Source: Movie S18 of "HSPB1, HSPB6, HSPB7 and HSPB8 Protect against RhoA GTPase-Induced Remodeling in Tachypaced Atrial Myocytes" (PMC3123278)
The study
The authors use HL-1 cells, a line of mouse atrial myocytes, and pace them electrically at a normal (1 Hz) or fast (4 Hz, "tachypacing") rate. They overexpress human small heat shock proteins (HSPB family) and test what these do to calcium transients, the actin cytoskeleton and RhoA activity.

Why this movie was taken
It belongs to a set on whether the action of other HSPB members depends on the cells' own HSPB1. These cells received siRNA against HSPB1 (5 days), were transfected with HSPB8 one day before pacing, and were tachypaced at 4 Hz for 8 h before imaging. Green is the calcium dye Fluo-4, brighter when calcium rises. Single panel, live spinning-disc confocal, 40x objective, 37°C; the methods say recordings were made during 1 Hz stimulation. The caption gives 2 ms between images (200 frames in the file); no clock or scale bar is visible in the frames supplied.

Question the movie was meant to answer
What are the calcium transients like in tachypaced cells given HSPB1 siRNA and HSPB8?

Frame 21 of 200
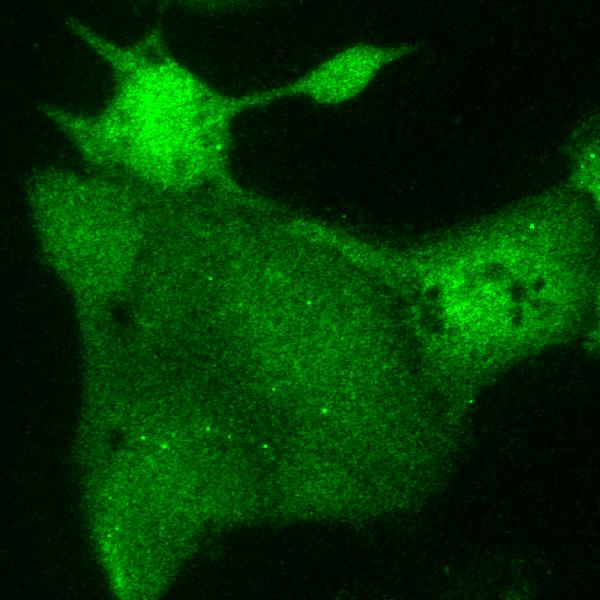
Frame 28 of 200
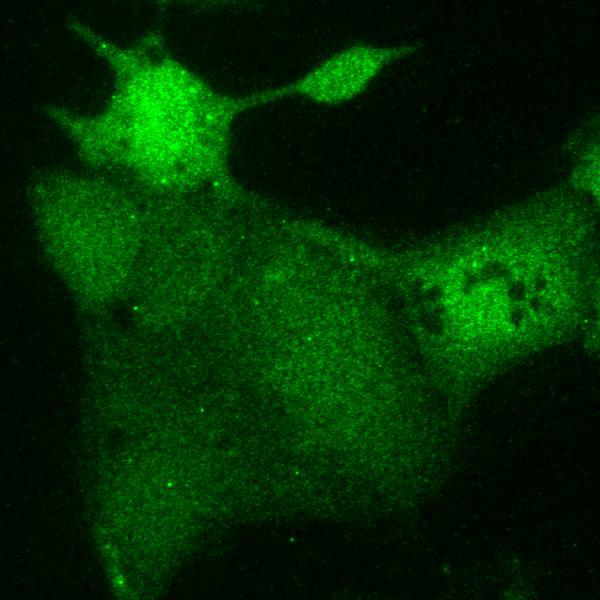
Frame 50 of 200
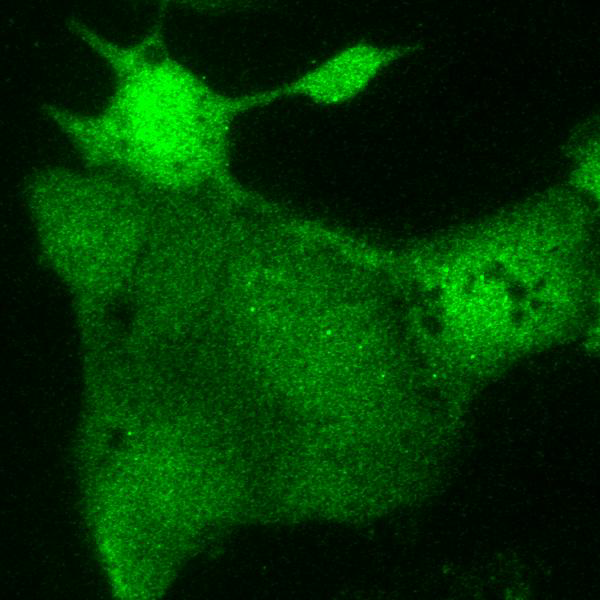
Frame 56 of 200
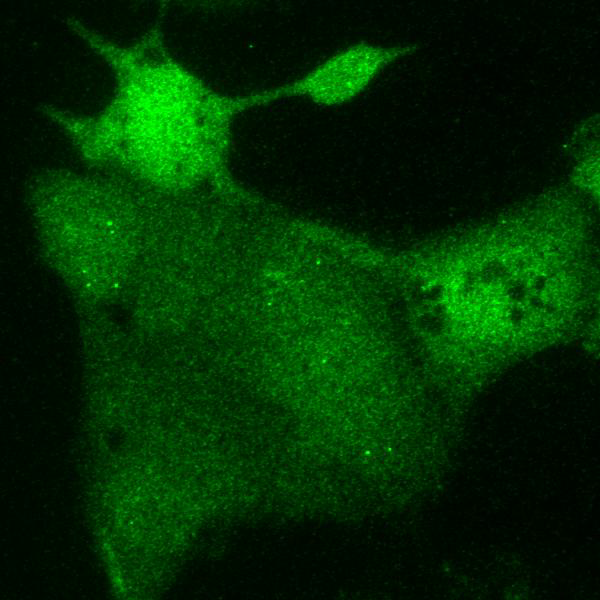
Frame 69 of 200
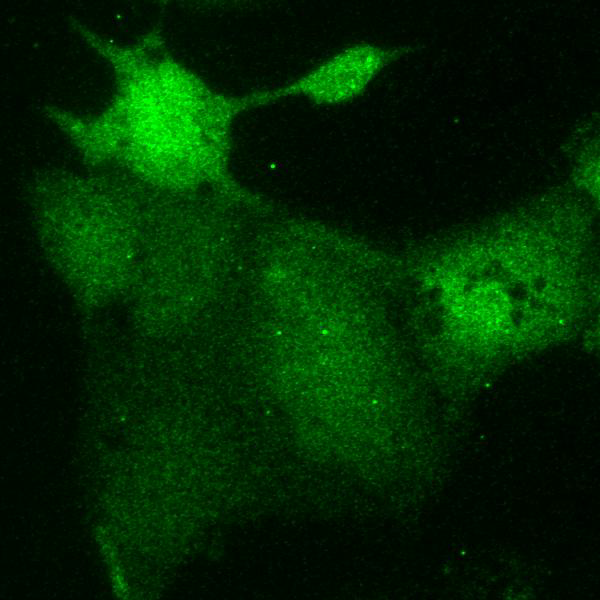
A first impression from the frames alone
On the same beats, touching myocytes range from more than a twofold calcium swing to almost none, and the brightest resting cells swing least. Seen: on every beat the lower cell reaches about 2.2 times rest and the thinnest cytoplasm almost 3 times. The vacuolated cell's outer cytoplasm reaches about 1.5, the upper-left cell 1.3, the slender cell 1.1-1.15 and the compact cell about 1.05 (values from the notes). The two brightest cells at rest swing least, although the ranking is not perfect. Known: Fluo-4 is not ratiometric, and heavy dye loading can buffer calcium, making transients smaller and slower. Inference: the protocol may have left some cells nearly intact and others failing, perhaps through uneven siRNA uptake or HSPB8 expression, so a field average of about 1.6 would describe neither group. Dye load, raised resting calcium or signal clipping in the compact cell could give the same pattern.

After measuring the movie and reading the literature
Neighbouring heart cells' calcium swings differ widely
In one field of about seven touching mouse atrial cells, the calcium signal on the same beats ranged from a more than twofold rise to almost none; brighter spots swung less, but that inverse trend is in all six movies measured, untreated controls included, so it does not show that the gene treatment left some cells rescued and others failing.

What is untested comes first. No movie shows which cells took up siRNA or HSPB8, the dye has one wavelength, and cells were sampled by hand in a single S18 field of about seven cells. Cause cannot be settled here.

The observation holds. On the same beats the lower flat cell reaches 2.26 times rest, thin cytoplasm about 3, the vacuolated cell's outer part 1.42, the slender cell 1.13 and the compact cell 1.07. The compact cell's small rise is locked to the beat (0 of 2000 random epochs as large) and is not explained by clipping or background choice. The two brightest cells swing least, in ratio and in grey levels. By tiles the ranking is looser, and absolute swing does not fall with brightness (+0.16).

Part of the spread lies within cells. Bright ovals that rise late and decay slowly have lower F/F0 than the cytoplasm beside them in 5 of 5 pairs, one of them only slightly; the same holds for 8 of 8 automatically found slow spots in the 1 Hz control. Their timing resembles nuclei in paced ventricular myocytes, although amplitude did not differ there. Nuclei are not the whole story: with slow tiles removed the inverse trend persists in 6 of 6 movies and S18's spread does not shrink.

The pattern is not special to this treatment. The inverse trend is in 5 of 5 other movies, including 1 Hz and tachypaced controls. The 1 Hz control's spread is 1.96 against 2.24 in S18, HSPB8 without siRNA 2.27, and siRNA with HSPB7 2.62; tachypaced control and mock with HSPB8 are narrow, 1.43 and 1.45, and weak. Dim yet weak spots exist too. The compact and slender cells may carry high resting calcium, much dye, or not be competent myocytes; a saturation model with assumed constants fits the middle cells but under-predicts the brightness of these two.

The first reader's cause, mosaic rescue, has one real support: the paper's stains show HSPB-positive cells beside negative ones. Against it, values are graded, and controls vary as well.

The paper plots means and single-cell traces, never the spread. HL-1 heterogeneity is already published (PMC3938655). What remains is a caution: in this field F/F0 depends on which cell, and which part of it, is outlined, from 1.07 to about 3. The captioned 2 ms interval is also doubtful, since beats recur every 30 frames.

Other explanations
1. Uneven siRNA or HSPB8 uptake leaves rescued and failing cells together (first reader). For: the paper's Fig 5A shows an HSPB7-positive cell with few stress fibres beside brightly stress-fibred negative cells, and Fig 4 an HSPB8 cell beside unstained ones, so mosaic expression is real in this system; lower cell 2.26 is near the paper's siRNA+HSPB8 mean of about 2.2 and weak cells are below the control's 1.4. Against: graded values, not two groups (1.07, 1.13, 1.42, 1.45, 1.70, 2.26); spread is not special to knock-down (S1 1.96, S10 without siRNA 2.27); mock+HSPB8 S17 is weak throughout (7 of 7 spots 1.10-1.34), though 2.2 is the published mean. No marker. About 20%, possibly on top of the best explanation.
2. Raised resting calcium and dye saturation in the compact and slender cells. A shared 256 nM step (Kd 345 nM, rest 100 nM, assumed) predicts brightness 1.86x and 1.44x for two cells (observed 1.97x, 1.22x), but under-predicts the two cells in question: 3.2x and 2.8x against 4.4x and 3.8x. The slender baseline also rises (about 21% summed). About 25% for those 2 cells; overlaps the best explanation.
3. Heavy dye load buffering calcium: slow decay seen in slender (half-decay 24) but not compact (12 vs 11 in the lower cell). About 15% for those cells.
4. Those 2 cells are not competent myocytes: shape fits, no marker. About 20%.
5. Clipping, pedestal or bleed: tested, rejected. Under 5%.

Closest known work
PMC3938655 (opened), nearest: states HL-1 cells are functionally heterogeneous, cites If in only 30% of cells, and makes clones for that reason. Same: cell-to-cell variation in this line. Left as new: per-spot F/F0 spread and its link to resting brightness in these tachypaced fields, a small addition.
PMC4405540 (opened): nuclear Fluo-4 transients slower than cytoplasmic under pacing (neonatal mouse ventricular myocytes). Same: slow timing. Differs: amplitudes were not different there; here ovals are lower.
PMC10659987 (opened): chemical dyes including Fluo-4 buffer calcium and impair contraction in other myocytes.
PMC3596315 (opened): Fluo-4 in paced HL-1; its "uniform" refers to beats and propagation, not amplitude between cells.

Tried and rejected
Clipping, pedestal, lateral bleed, flicker chance and lateral movement of the slender cell (focus not tested). "Spread is widest in the two knock-down movies": suggested by hand spots (3.05 and 3.05), withdrawn because tiles put S10 (no siRNA) level with S18 and S1 close behind. "Nuclei explain the ranking": only partly, since the trend and spread survive removal of slow tiles. "Bright spots have smaller absolute swings" as a general rule: 0 of 5 other movies. Not done: automatic per-cell segmentation.

